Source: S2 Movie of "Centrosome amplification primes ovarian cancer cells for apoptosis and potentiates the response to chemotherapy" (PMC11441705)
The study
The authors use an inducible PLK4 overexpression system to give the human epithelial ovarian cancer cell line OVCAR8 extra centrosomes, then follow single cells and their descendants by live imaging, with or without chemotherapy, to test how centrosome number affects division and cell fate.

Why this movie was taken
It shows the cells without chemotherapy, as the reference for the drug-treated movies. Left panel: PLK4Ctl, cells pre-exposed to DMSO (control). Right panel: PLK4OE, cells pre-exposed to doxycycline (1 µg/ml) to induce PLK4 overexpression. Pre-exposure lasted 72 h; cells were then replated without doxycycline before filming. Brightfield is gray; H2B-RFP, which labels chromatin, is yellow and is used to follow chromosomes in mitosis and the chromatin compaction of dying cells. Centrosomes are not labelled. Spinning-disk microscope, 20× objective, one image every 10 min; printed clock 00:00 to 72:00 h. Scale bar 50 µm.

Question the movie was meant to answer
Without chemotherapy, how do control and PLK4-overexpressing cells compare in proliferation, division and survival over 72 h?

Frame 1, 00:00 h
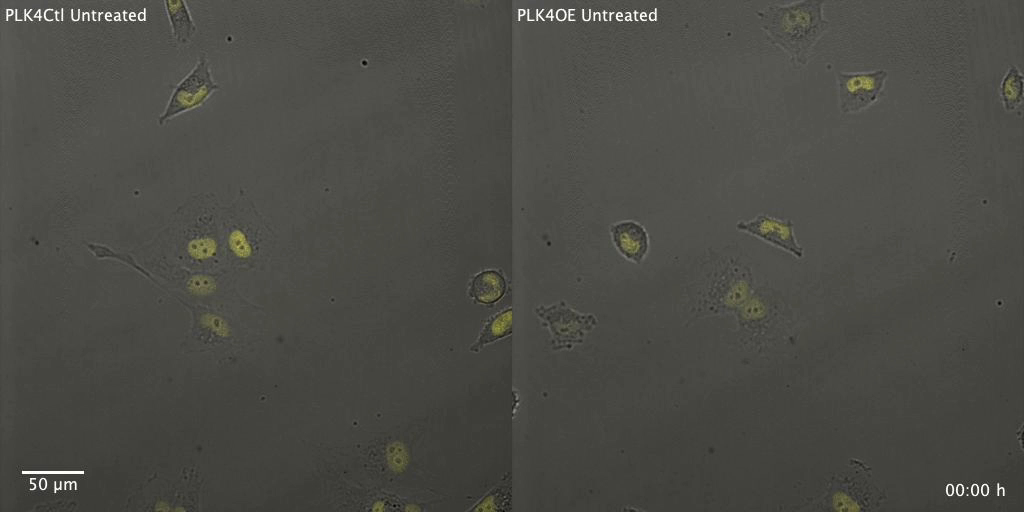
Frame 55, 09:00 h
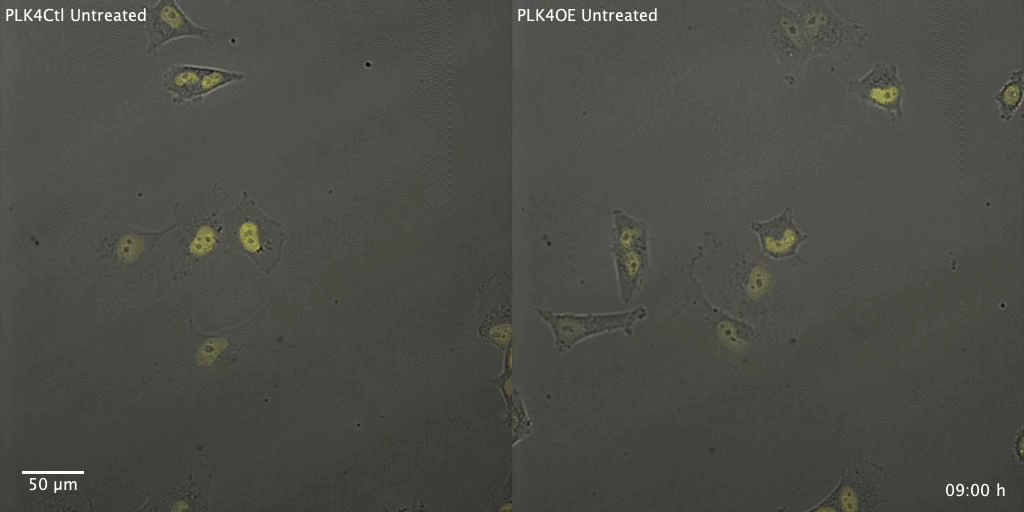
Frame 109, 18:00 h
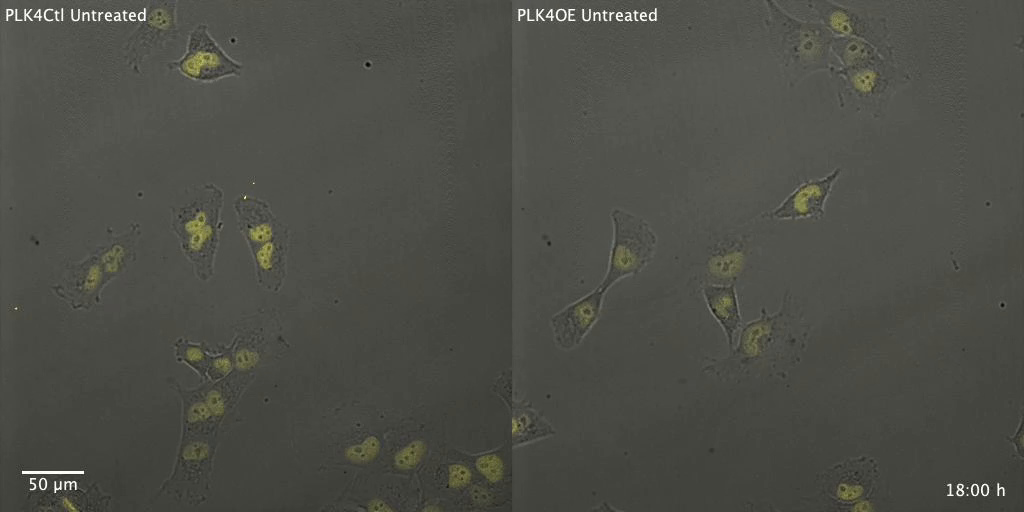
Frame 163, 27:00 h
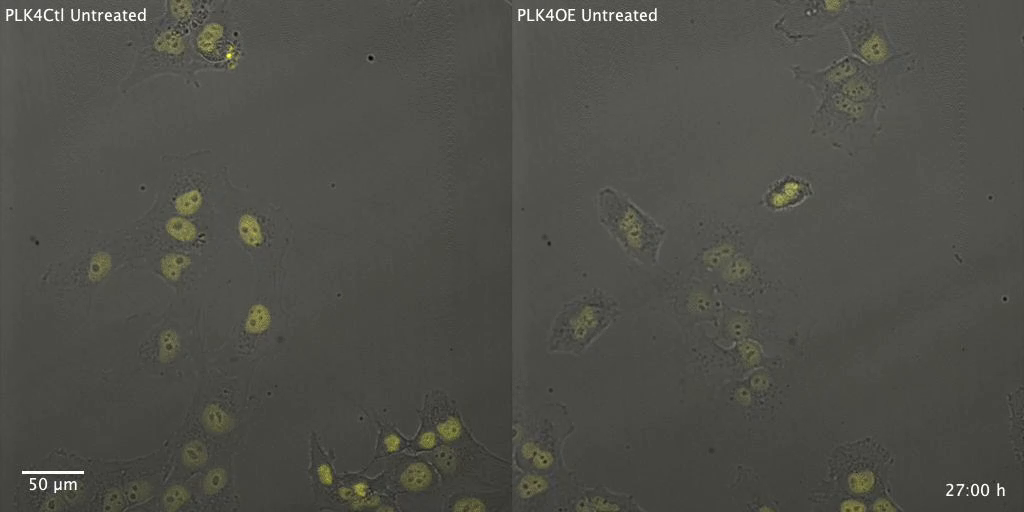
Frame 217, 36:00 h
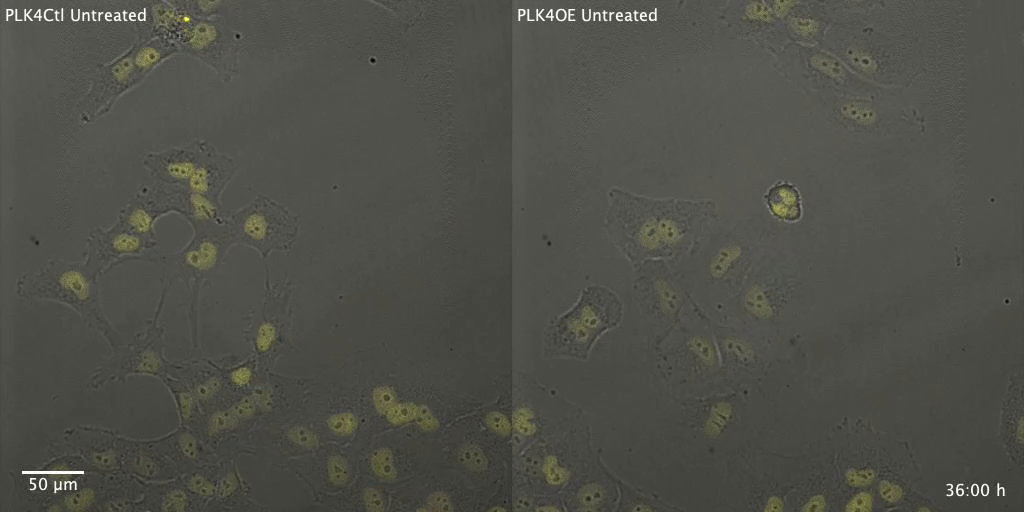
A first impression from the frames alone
A C-shaped nucleus is present for about 21 h before the only plate-less mitosis. Seen: this cell has a curved, notched nucleus from the first frames. It migrates without dividing, rounds at about 21:20, and is the only followed cell that never forms a straight plate before blebbing into two masses plus a smaller piece (22:50). The notes treat the mitosis as the anomaly, but the nuclear deformity came first. Inference: the notch could hold a cluster of extra centrosomes pressing on the nucleus, or be the scar of an earlier missegregation during the 72 h of PLK4 induction. Either would make nuclear shape an early sign of a faulty division. This is one cell.

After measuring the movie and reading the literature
Notched nucleus before abnormal division, control cell too
One cancer cell with induced extra centrosomes kept a C-shaped nucleus for about 20 hours before an abnormal-looking division, but one control cell in the same movie also went from a notched nucleus to a division without a visible straight plate, so no link to extra centrosomes is shown.

Three tests that would decide this claim are missing. Centrosomes and spindles are not labelled, and a blind count of notched against smooth nuclei by outcome was not completed. What follows rests on three cells chosen with their outcomes known.

A compact migrating PLK4OE cell carries a C-shaped nucleus from the first frame until about frame 120. Its outline has a median solidity of 0.82 over 135 frames, the lowest of 24 non-edge tracks that start before frame 80, and holds at 0.80-0.83 to frame 117. The notch is real and long-lived. Some later tracks, in both panels, have similarly low values and were not inspected, so it may not be rare.

The next division shows no straight plate: chromatin axis ratio 1.06-1.29, against 2.4-2.6 for a clear plate in a neighbour. It ends in blebbing, two masses and a small piece. A compact body with two or more nuclei or lobes remains for about 22 h.

The control panel weakens the link to extra centrosomes. One PLK4Ctl cell begins notched (solidity 0.86), rounds up, shows no straight plate (ratio 1.16-1.44), then makes a two-band anaphase. So 2 of 2 deeply notched cells inspected lacked a straight plate, but one of them had no PLK4 induction. Only 9 frames precede its rounding, so a day-long notch in a control is not shown. Its later two nuclei may belong to two overlapping cells, since one body dies while a nucleus survives.

A PLK4OE cell with a milder, kidney-shaped nucleus smoothed its outline and divided with a straight plate. Poor spreading might underlie both notch and odd division; this is untested. The target's rosette and stacked outlines fit a plate seen end-on, and H2B was acquired as a z-stack, but the extra piece argues for some true missegregation. The notch faces the cytoplasm less consistently in this cell than in the control or kidney-shaped cell, which gives the centrosome-cluster idea no support. One fixed image with a cluster beside a slightly concave nuclear edge keeps it possible.

The paper reports more slight missegregation and negligible multipolar division in untreated PLK4OE cells. In the text passages, Fig 1, S1 Fig, S2 Fig and reviewer response that I read, nuclear shape is not related to the next mitosis. S3 Fig, with untreated FUCCI profiles, was not opened. The source paper is the only paper opened; six searches gave no direct test.

Verdict: the deformity in this one cell is confirmed. Its uniqueness is not, and neither its cause nor its predictive value can be told from this movie.

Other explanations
1) Extra-centrosome cluster pressing into the nucleus, then a multipolar or poorly clustered spindle (about 20%). For: most PLK4OE cells have more than 2 centrosomes, and the one PLK4OE example in S1A has its cluster beside a slightly concave nuclear edge. Against: 1 control cell shows a similar notch and mitosis; multipolar division was negligible in untreated PLK4OE; the notch faces the cytoplasm less consistently in the target (median 33 degrees, 63% of 122 frames within 45, 24% beyond 90) than in the control (18 degrees, 9 of 9 frames) and the kidney-shaped cell (11 degrees, 98% of 60). Centrosomes are not labelled, so it is not excluded.
2) Scar of an earlier missegregation or failed cytokinesis (about 20%). For: the nuclei are lobed, and slight missegregation is reported in about 20% (control) and 36% (PLK4OE) of mitoses. Against: history not filmed; target area and integrated H2B (about 14,000-15,000 from frame 37) are not above the kidney-shaped neighbour's (about 15,000-18,000), and expression differs between cells, so ploidy is unreadable.
3) Artefact for the notch itself: under 2%, visible by eye in every sampled interphase frame to about 120.

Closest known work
PMC11441705 (opened in part; the only paper opened): same cells; reports more slight missegregation, longer mitosis and pseudo-bipolar spindles after PLK4 induction. Different: nuclear notching before mitosis is not treated in what I read. What is left as new is only a three-cell anecdote about nuclear shape before mitosis. Search abstracts, not opened, leads only: PMC13258745, chromosomes at the nuclear periphery or behind spindle poles risk missegregation (no notches or extra centrosomes); PMC10791920, nuclear LINC signal positions centrosomes in RPE-1 prophase; PMC4350100, YB-1 loss gives lobulated nuclei by a telophase defect; PMC12669695, without Aurora A activity segregated chromosomes bend around NuMA-rich poles. 6 searches of openly licensed titles and abstracts found no direct test; that is not proof of absence.

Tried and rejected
Global threshold replaced by a per-object threshold because dim nuclei could fragment. Solidity ranking gave no notch-versus-outcome table: most of the lowest values have large areas that suggest merged nuclei, but several have single-nucleus areas and were not inspected. Integrated H2B rejected as a ploidy measure. Notch direction went against the centrosome-cluster reading, being least consistent in the target. Montage of other PLK4OE mitoses: E, F, G and H show plates (4 cells), B a band then a rosette; crops A and C missed their mitoses and D shows none, so 'only plate-less mitosis' was not tested exhaustively. S3/S5 tracks confounded by drug and merging.

